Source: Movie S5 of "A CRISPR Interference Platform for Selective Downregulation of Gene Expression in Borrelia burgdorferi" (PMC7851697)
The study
The authors build an IPTG-inducible dCas9 system for the Lyme disease spirochete B. burgdorferi and test it by targeting genes for motility and cell shape. One target is flaB, which encodes flagellin, the major structural component of the periplasmic flagella.

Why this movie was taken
It belongs to a set of movies comparing control cells with cells carrying a guide RNA against flaB. This one is most likely strain CJW_Bb313 (dcas9 and the flaB guide RNA on one shuttle vector) after 2 days in 0.1 mM IPTG. Single panel, live cell in liquid culture sample, apparently darkfield with inverted contrast (cell dark on a light background); no fluorescent marker. The printed clock runs from 00.000 to 19.800, apparently seconds, about 0.2 s per frame. The black bar is a scale bar; its length is not stated.

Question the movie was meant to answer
What shape does the cell have, and does it move or change shape over about 20 s, and where along its length?

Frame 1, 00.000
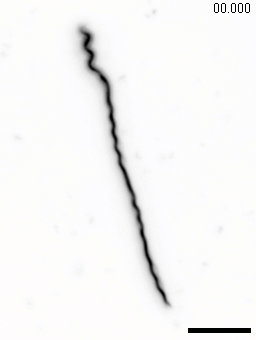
This is a single *Borrelia burgdorferi* spirochete, whose motors and skeleton are the same structures. From work on normal cells, bundles of flagella anchored near each pole lie in the periplasm, between the outer membrane and the flexible cell cylinder, and extend toward midcell. Their stiffness bends the cylinder into a flat wave, and their rotation sends that wave along the body. Mutants lacking FlaB, the main filament protein, are rod-shaped and non-motile. Here dCas9 has probably been blocking *flaB* transcription for two days, so growth and division should dilute the flagellin already made; the movie asks which parts of the cell can still bend and move.

The cell now has two mechanical states along its length. One end is thrown into a few tight, deep waves, then a broad bend leads into a long, nearly straight body with only shallow ripples reaching the other pole. The wavy end probably keeps a flagellar bundle, perhaps inherited at an old pole, while the rest has too little flagellar filament to bend the cylinder strongly. Flagella are not visible here, and part of the contrast in wave depth could reflect viewing a flat wave edge-on. One frame cannot show whether the motors are turning.

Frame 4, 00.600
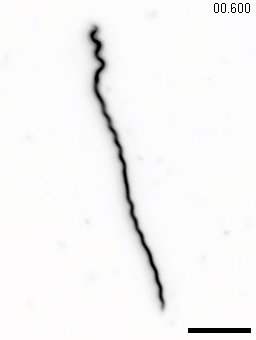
The cell has rolled about half a turn around its long axis while barely moving along it. It creeps first: by 0.2 s the shallow ripples of the long body have slid about a sixth of their spacing toward the wavy pole, while the tight waves stay put. Near 0.4 s the body appears in two mirror-image poses at once, either from a flip during the exposure or from blended frames, and by 0.6 s it has settled in the reversed pose. The broad bend and the far pole's slight curve have reversed along with the tight waves, which fits the cell cylinder turning largely as one piece; a wave travelling along the flagellated end would not by itself mirror the whole body.

In normal *B. burgdorferi*, flagellar rotation is balanced by the cylinder rolling the other way. Motors at the wavy end are probably supplying that torque here, as a half-turn this fast seems too abrupt for thermal drift, though fluid flow remains possible. The nearly straight part seems to be carried round as a passive load. Its ripples slide without losing depth, as a shallow helix would when turned; a flat wave seen edge-on should change depth instead, so the body is probably only weakly bent.

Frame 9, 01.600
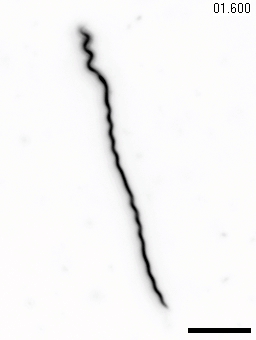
The cell alternates between holding still and flipping rather than undulating steadily. From 0.6 to 1.2 s the tight waves stay fixed and the whole body keeps its pose, so the wavy end is bent but sends no visible wave along itself. Only the long body's ripples creep, by about 20° of roll, toward the wavy pole as they did before the first flip. The cell then rolls again: at 1.4 s a faint mirror-image pose overlaps the old one, and by 1.6 s the tight waves, broad bend and far-pole curve have all reversed, with little net travel.

A repeat flip in place makes fluid flow less likely and favours torque from the cell's own motors. The cylinder may rest with its bend flat against glass, so that torque must overcome a barrier before it snaps over; intermittent motor rotation would look similar. The two half-turns could complete one revolution or be a flip and return, since the intermediate orientation is not resolved; creep in the same sense in both poses leans toward one revolution. The long body remains only shallowly rippled and again follows as one piece.

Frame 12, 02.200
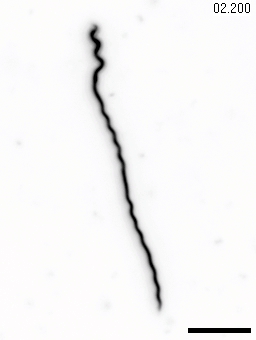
The cell completes a third half-roll in place, so rolling is a repeated behaviour of this cell rather than a chance tumble. It holds its pose through 1.8 s, both mirror poses overlap at 2.0 s, and by 2.2 s the tight waves and broad bend have swapped sides. The two poses cross at shared points all the way down, and even the shallow ripples of the long body form small loops, so torque turns the cylinder along its whole length with little visible twist.

The rests between flips differ, about 1 s and then 0.6 s, which fits motor torque repeatedly overcoming a hold, probably contact with the glass, or motors that work in bursts. Steady rolling should show more intermediate views. In normal cells, flagellar waves run along the body several times a second and drive swimming; here no travelling wave is visible and the cell gains almost no ground. The direction of each roll remains unresolved.

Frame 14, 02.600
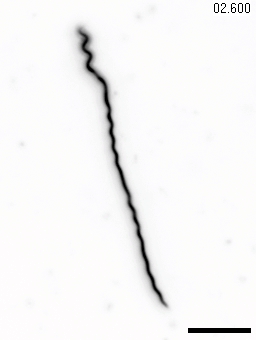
The cell makes a fourth half-roll, and the holds between rolls are shortening: about 1 s, then 0.6 s, now 0.4 s or less. It is sharp in one pose at 2.2 s. Both mirror poses appear at 2.4 s, the new one darker around the broad bend, and by 2.6 s the tight waves, bend and far-pole curve have all reversed. If the overlap was captured within one exposure rather than created by blending, the cell snapped over early in that exposure, and the clear gaps between the two outlines mean it spent little time between poses.

Faster turnover with the flip still abrupt fits a weakening hold on the cylinder, perhaps looser contact with the glass, or rising motor torque; four intervals cannot separate these from irregular bursts. The long body still rolls along with the wavy end, showing no new bends. With almost no net travel, the torque is being spent on rolling rather than swimming.

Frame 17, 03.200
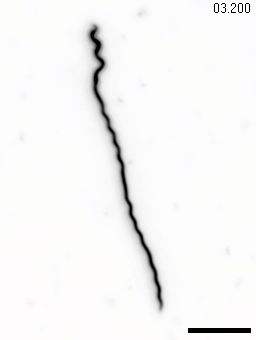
The cell makes a fifth half-roll in place, but the hold before it lengthens again, so the earlier suggestion that holds were steadily shortening does not stand. Double-pose frames have come 1.0, 0.6, 0.4 and now 0.6 s apart, which fits irregular release from a hold, or bursts of motor activity, better than progressive loosening or rising torque. The body keeps its pose through 2.8 s, shows both mirror poses at 3.0 s, and by 3.2 s the tight waves, broad bend and far-pole curve have all reversed.

The two outlines alone do not prove a single snap. A cylinder rolling steadily through the exposure would also look darkest at its side-to-side extremes, so one double-pose frame could hide extra turns. The sharp, unchanged poses on either side still argue for intermittent rolling. The wavy end keeps its bends, the long body stays shallow, and neither gains ground, as expected if the torque turns the whole cell without producing a useful travelling wave.

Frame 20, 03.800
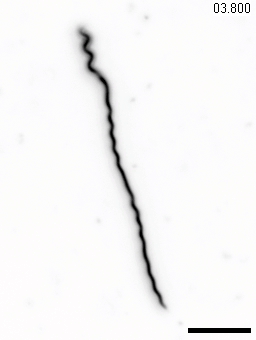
The cell makes a sixth half-roll in place. It rests through 3.4 s, shows both mirror poses at 3.6 s, and by 3.8 s the tight waves, broad bend and far-pole curve have all reversed. The last three half-rolls come about 0.6 s apart or less, so torque still acts on the cylinder and shows no sign of running down.

At 3.6 s the old pose is much darker than the new one. Steady spinning through that exposure should darken both about equally, so this uneven pair better fits a hold followed by a late snap, although blended frames could look similar. The same bends return as near mirror images, so the cylinder seems to turn as a stiff, already curved body. Any flagella left at the wavy end are probably holding that curvature and supplying the torque, while the shallow body is carried round; no wave is seen travelling along either part.

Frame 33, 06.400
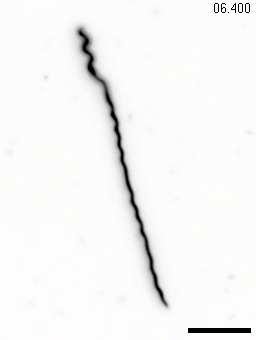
The cell has stopped its regular flipping and settled into its longest hold so far, about 2.6 s in nearly the same pose, so my remark that the torque showed no sign of running down was premature. The motors may have paused, or still be pushing against a firmer hold, perhaps at the glass; a stalled motor and a resting one look alike here.

The hold is not rigid. Within the first 0.4 s the long body loses its gentle midcell curve and its ripples slide toward the wavy pole, as for a roll of roughly 30°; they then almost stop until about 6.0 s, when the cell shifts a little further. The broad bend flattens more gradually, while the cylinder darkens where the bend meets the tight waves. The ripples slide together along the body and keep their depth, so a partial roll that slows almost to a stall explains the change better than elastic relaxation. The tight waves change little, but a flat wave rolled this far loses only a small part of its apparent depth, so no twist between wavy end and body is needed. Neither pole advances, and no wave visibly travels from the wavy end.

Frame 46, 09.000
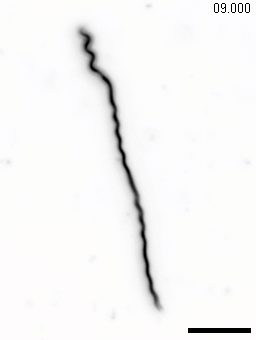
The cell rolls slowly toward an edge-on pose, pauses, then snaps open again. From 6.4 to about 8.2 s the tight waves flatten in view and darken, while the long body bows gently and its ripples slide about a sixth of their spacing toward the wavy pole; little changes by 8.6 s. At 8.8 s the long body is smeared into paired outlines while the wavy end is still dark and compressed, and by 9.0 s the deep waves and sharp broad bend are back. They return on the same side as at 6.4 s rather than mirrored, so the cell either recoiled or turned fast through the mirrored pose; the smeared frame looks mostly like the old and new poses, without settling which. The slow approach favours weak torque or gradual creep against a hold over complete rest.

The tight waves lose most of their apparent depth as the cell turns, as a flattened wave should. The body's ripples keep theirs while sliding, as a shallow helix should, and since 3.8 s they have slid by about a quarter of a turn, matching the edge-on view of the wavy end. The two parts therefore roll roughly together. The body does not hide deep waves edge-on, which favours a real lack of flagellar bending there. Both tips blur at 9.0 s, without net swimming.

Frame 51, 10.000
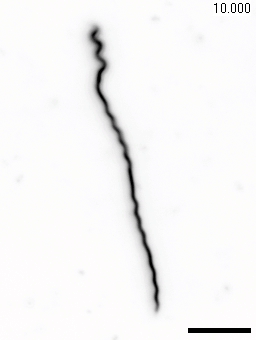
The cell resumes its half-rolls, and this one shows a slow build-up before a fast release. From 9.0 to 9.6 s the broad bend flattens, the long body's gentle curves straighten and its ripples slide toward the wavy pole by roughly 60° of roll, while the cylinder darkens where the bend meets the tight waves, probably because that stretch tips toward the viewer. At 9.8 s a faint mirrored outline appears beside the bend, and by 10.0 s the tight waves, broad bend and far-pole curve have all reversed.

The same flattening and darkening came before the long stall, so it probably marks torque pushing against a hold, which this time gives way. This favours continued motor torque over complete rest between flips, though elastic relaxation could also add to the creep. The ripples slide by similar amounts along the whole long body, so the creep looks like a slow roll of the cylinder as one piece rather than twist stored along it. The long body gains no deep waves, and the cell makes little net advance.

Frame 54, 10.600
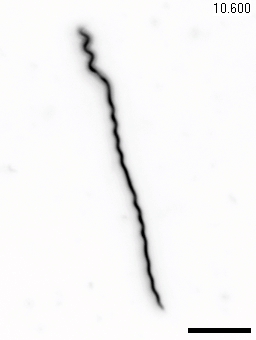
The cell makes another half-roll 0.6 s after the last, so the short rhythm seen before the long stall has returned and the cell evidently still had torque available. The body holds its pose through 10.2 s, with the broad bend and long body straightening slightly. At 10.4 s both mirror poses appear, and by 10.6 s the tight waves, bend and far-pole curve have reversed. The two outlines at 10.4 s are about equally dark, which fits a mid-exposure snap, but here steady spinning or blended frames would look much the same.

The broad bend is shallow in both outlines, then opens into a sharp kink by 10.6 s, while the tight waves keep their depth. The bend therefore probably lags the wavy end in roll, with elastic twist between them relaxing after the turn. Paired outlines down to the forked far pole show the weakly bent body still turning too, without swimming.

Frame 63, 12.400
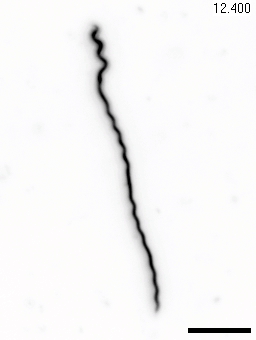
The cell turns over again, but only after a disturbance that leaves it in its old pose. It holds through 11.0 s. At 11.2 s the long body is smeared into paired outlines from just below the broad bend toward the far pole, while the tight waves look compressed and darker. By 11.4 s the whole cell is back on its original side, so it either rocked partway and recoiled or went through a full revolution. The broad bend stays on its old side at 11.2 s while the body blurs, which slightly favours an incomplete turn.

From 11.4 to 12.0 s the bend flattens slightly, as before earlier releases, and the body's ripples slide toward the wavy pole; by 12.4 s the tight waves, bend and far-pole curve have reversed. The ripples slide by similar amounts along the long body, so slow rolling against a hold, then sudden release, fits better than twist winding up in it. After more than 12 s, neither pole has gained ground and the body remains shallowly rippled, so rolling persists without an effective swimming wave.

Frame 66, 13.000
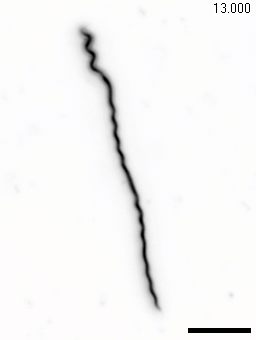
The cell makes another half-roll, this time cleanly resolved as a fast snap after a hold. The cylinder keeps its pose from 12.4 to 12.8 s, then by 13.0 s the tight waves, broad bend and far-pole curve have all reversed, with no second outline. The turnover therefore took less than about 0.2 s, which supports intermittent rolling more strongly than the double-pose frames could. The bend shows no clear flattening beforehand, so visible winding does not precede every release; the motors may instead fire in bursts, or the hold may give way before the cylinder twists noticeably.

A short, dark, thick stretch sits at the broad bend in both poses, even when the bend is wide open at 13.0 s. My earlier reading of that darkening as tilt toward the viewer is probably incomplete: part of it may be a lasting local feature of the cell. The long body follows the roll, still shallowly rippled, and the cell makes little net advance.

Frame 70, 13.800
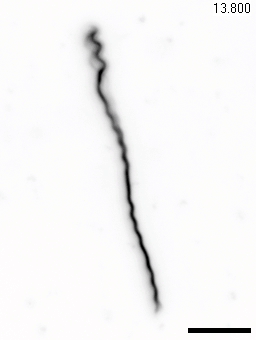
The cell holds for about 0.6 s, then makes another half-roll in place. During the hold, the tight waves and bend stay on the same side while the long body's midcell curve straightens, mostly by 13.4 s, and its ripples slide toward the wavy pole by more than 60° of roll. The dark stretch shifts from beside the broad bend to the last deep wave. This slow change probably reflects a partial roll under torque before release, so slow creep may still precede some flips. A fixed thickening should not shift this way; my suggestion of a lasting local feature now looks less likely than a tilt effect.

At 13.8 s the new pose dominates, with a faint old outline beside the tight waves, as expected from an early snap, although blended frames could look similar. The body just beyond the bend is smeared and the far pole is forked, while the stretch between is sharper. The roll therefore reaches both ends, but the body gains no deep waves and the cell makes little net advance.

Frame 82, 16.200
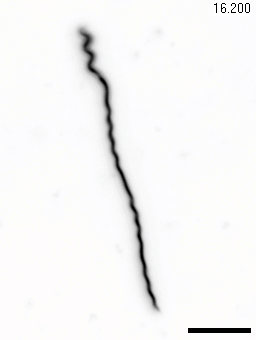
The cell holds for roughly 1 s, then makes at least three half-rolls in quick succession. It keeps one pose through 14.8 s. At 15.0 s a mirrored pose dominates over a faint old outline, as expected from an early snap, and the pose is reversed again at 15.8 s and once more by 16.2 s. Torque is therefore still available late in the movie, and its release remains irregular, which fits bursts of motor activity or a hold that gives way unevenly.

At 15.4 s, before the next reversal, the long body has straightened and the cylinder is darkest where the bend meets the tight waves; by 16.2 s the midcell curve is back and a dark stretch again lies beside the bend, on its wave side. This shift supports a tilt effect and suggests that a slight roll can occur within a short hold. The tight waves return each time with similar depth and spacing, while the body stays shallow, so the cell keeps turning over without gaining ground. Between 15.2 and 15.4 s the ripples slide toward the wavy pole, and at 16.2 s they begin again from the start of that range, as if this pose is entered from the far side. That leans toward onward rolling, though no turn is followed directly.

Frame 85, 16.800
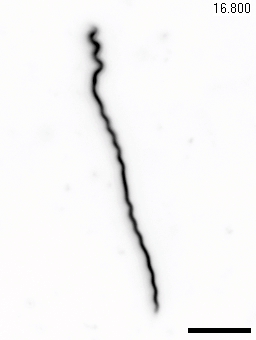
The cell turns over again, and this cycle shows clearly a gradual build-up followed by a snap. From 16.2 to 16.6 s the long body straightens and the darkest stretch moves from beside the broad bend to its junction with the tight waves, which keep their depth. The body's ripples slide toward the wavy pole over the same interval, by 50° to 70° of roll and by similar amounts along the body. At 16.6 s the segment just beyond the bend turns faint and slightly smeared, perhaps the first part to give way. By 16.8 s the whole cell is sharp in the mirrored pose, with its midcell curve restored.

The new pose begins with a dark stretch back beside the bend, on its wave side, much as at 16.2 s. The ripples then lie further along in the same sense as the creep, by well under half a spacing, so an onward roll is the shorter route to the new pose and is favoured over rocking back. Motor torque probably creeps the cylinder round until its hold gives way, but the cell still makes little net advance.

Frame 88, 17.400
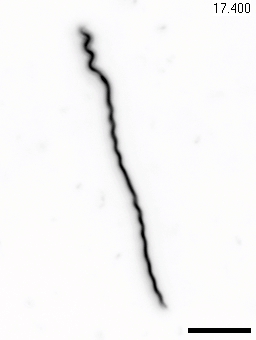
The cell makes another half-roll after a hold of about 0.4 s, so torque is still being released at short intervals. The tight waves and broad bend barely change through 17.0 s, and at 17.2 s the old pose dominates over a faint mirrored outline, as expected from a snap late in the exposure, although blended frames could look similar. By 17.4 s the whole cell is reversed and sharp. The bend is shallow in the faint outline and then opens into a sharp kink, so elastic twist or bending between the wavy end and the body probably relaxes after the turn.

The dark stretch stays about the same distance from the last deep wave before and after this roll, on the wave side of the bend. A local thickening or density is therefore plausible again alongside tilt. The body's ripples creep only slightly before this release, so visible creep does not precede every roll. The body stays shallowly rippled, without swimming.

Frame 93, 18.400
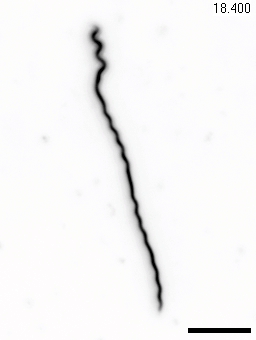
The cell creeps during a hold of at least 0.6 s, then makes another half-roll in place. From 17.4 to 17.8 s the long body's midcell curve straightens and the darkest stretch moves from beside the broad bend to the last deep wave, while the tight waves stay on the same side. The body's ripples slide toward the wavy pole meanwhile, by 50° to 65° of roll by 18.0 s. At 18.2 s both mirror poses appear about equally dark, as in a mid-exposure snap, although steady spinning or blending could look similar. By 18.4 s the cell is reversed and sharp.

This shift within one hold weakens my last note's case for a fixed thickening and again favours tilt as the cell rolls slowly under motor torque. The ripples have crept the same way whenever this pose was held, and each return to it begins from the start of their range, which favours onward rolling over rocking; elastic recoil could also reset the shape, so this is not proof. The body still gains no deep waves, and the cell makes little net advance.

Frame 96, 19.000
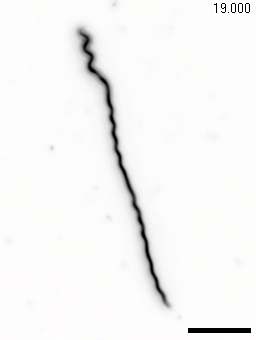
The cell makes another half-roll in place, about 0.6 s after the last, so torque is still turning it near the end of the movie. It holds its pose through 18.6 s with almost no creep, shows both mirror poses about equally dark at 18.8 s, and by 19.0 s the tight waves, broad bend and far-pole curve have all reversed. As at 13.0 s, visible winding does not precede every release.

The two outlines meet at clear crossing points along the wavy end, with open loops between. A wave sliding steadily along that end, or a helix turning steadily, should smear those points, so this favours a flat wave rolling about its axis or an abrupt snap. The bend is shallow in both outlines, then opens into a sharp kink, again suggesting elastic relaxation between wavy end and body after the turn. The long body keeps only shallow ripples, and the cell makes little net advance.

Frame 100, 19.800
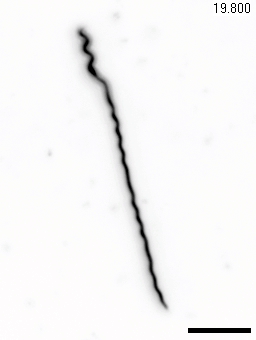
The cell ends the movie in a hold, creeping without flipping for 0.8 s. The tight waves keep their side, depth and spacing. Meanwhile the long body's midcell curve straightens, its ripples slide toward the wavy pole by about 50° of roll, the broad bend flattens, and the cylinder darkens at its junction with the last deep wave while the stretch just beyond the bend fades. This resembles the approach to several earlier releases, so the motors are probably still turning the cylinder slowly against a hold, although elastic relaxation could contribute. The recording stops before any release.

Over about 20 s, the cell has kept deep bends at one end and shallow ripples elsewhere, rolling repeatedly without effective swimming. The ripples slide along the body by similar amounts and at constant depth, as a weak helix does when it is turned, and always the same way while this pose is held, so the cell probably rolls onward in one sense. This fits flagellar filaments retained mainly at the wavy end after *flaB* repression, with motors there turning a poorly flagellated body. Flagella were never seen, however, and the nature of the hold is not resolved.

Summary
In normal *B. burgdorferi*, periplasmic flagella bend the flexible cell cylinder into a flat wave, and their rotation drives the wave and swimming. Here *flaB* repression has probably depleted flagellin for two days. From 0.0 s the cell keeps a few deep waves at one end, a broad bend, and a long body with shallow ripples.

The cell rolls in place by abrupt half-turns: six by 3.8 s, then at least twelve between about 9.8 and 19.0 s, usually 0.4 to 1 s apart. From 3.8 to 8.6 s it creeps to an edge-on pose, and by 9.0 s it snaps back to the side it held. At 11.2 s the body blurs, then returns to its old pose. During holds in one pose the body's ripples slide toward the wavy pole without losing depth, by similar amounts along the body, as a shallow helix does when turned; in the mirrored pose they creep little. The cell therefore probably rolls onward in one sense, slowly against a hold and then fast. The likely cause is torque from motors at the wavy end, working against glass contact or in bursts. A poorly flagellated body is probably carried round with it.

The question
The movie answers partly. The cell is deeply wavy at one end and nearly straight with shallow ripples elsewhere (0.0, 3.2, 10.6, 16.2, 19.8 s). It moves, but mainly by rolling along its whole length, with mirror poses at 0.0 and 3.2 s and a clean snap between 12.8 and 13.0 s. Net travel is negligible, about 1% of its length. Slow changes in the bend and long body (3.8 to 8.6, 16.2 to 16.6, 19.0 to 19.8 s) look mostly like partial roll, while the deep waves persist. No wave is seen travelling along the deep-waved end, though 0.2 s sampling could miss one. With no control, flagellar label or replicate cells, this movie alone cannot show that *flaB* repression caused the phenotype. Companion movies, whose strains I infer, point the same way: three show cells about a third as long with waves along the whole length, and two show longer cells wavy mainly at one end.

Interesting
1. The cell is roughly 16 times as long as one deep wave. If those waves keep the normal 2.83 μm pitch it is about 46 μm long, against 10 to 20 μm for normal cells [PMC5595309]. I am fairly confident it is unusually long, less so why: one filament and unseparated daughters look alike here. In cells lacking *flaB*, wall growth keeps a pattern similar to normal [PMC13393453]. Membrane and peptidoglycan labelling would reveal septa.

2. The long body's ripples have spacing similar to the deep waves, but fade in a smoother stretch near midcell, and they behave as a shallow helix rather than a flat wave. This could mean sparse filaments reaching from both ends with a gap between, or a future division site. In paralysed *motB* mutants, ribbons and the flat wave are likewise confined to the cell ends [PMC5595309], so weak motor action is another possibility. Confidence is low. Cryo-electron tomography, or flagellin immunostaining after permeabilisation with pole-age labelling, could distinguish these and test inheritance of old flagella.

3. Slow creep precedes many snaps in one pose but hardly any in the mirrored pose. I am fairly confident of the pattern. Since the ripples shift nearly together along the body, the creep is probably slow rolling against an uneven hold, not twist stored along the body. Imaging at hundreds of frames per second in viscous medium away from glass, with and without a proton-motive-force inhibitor, would separate motor bursts from surface sticking and confirm the roll direction.

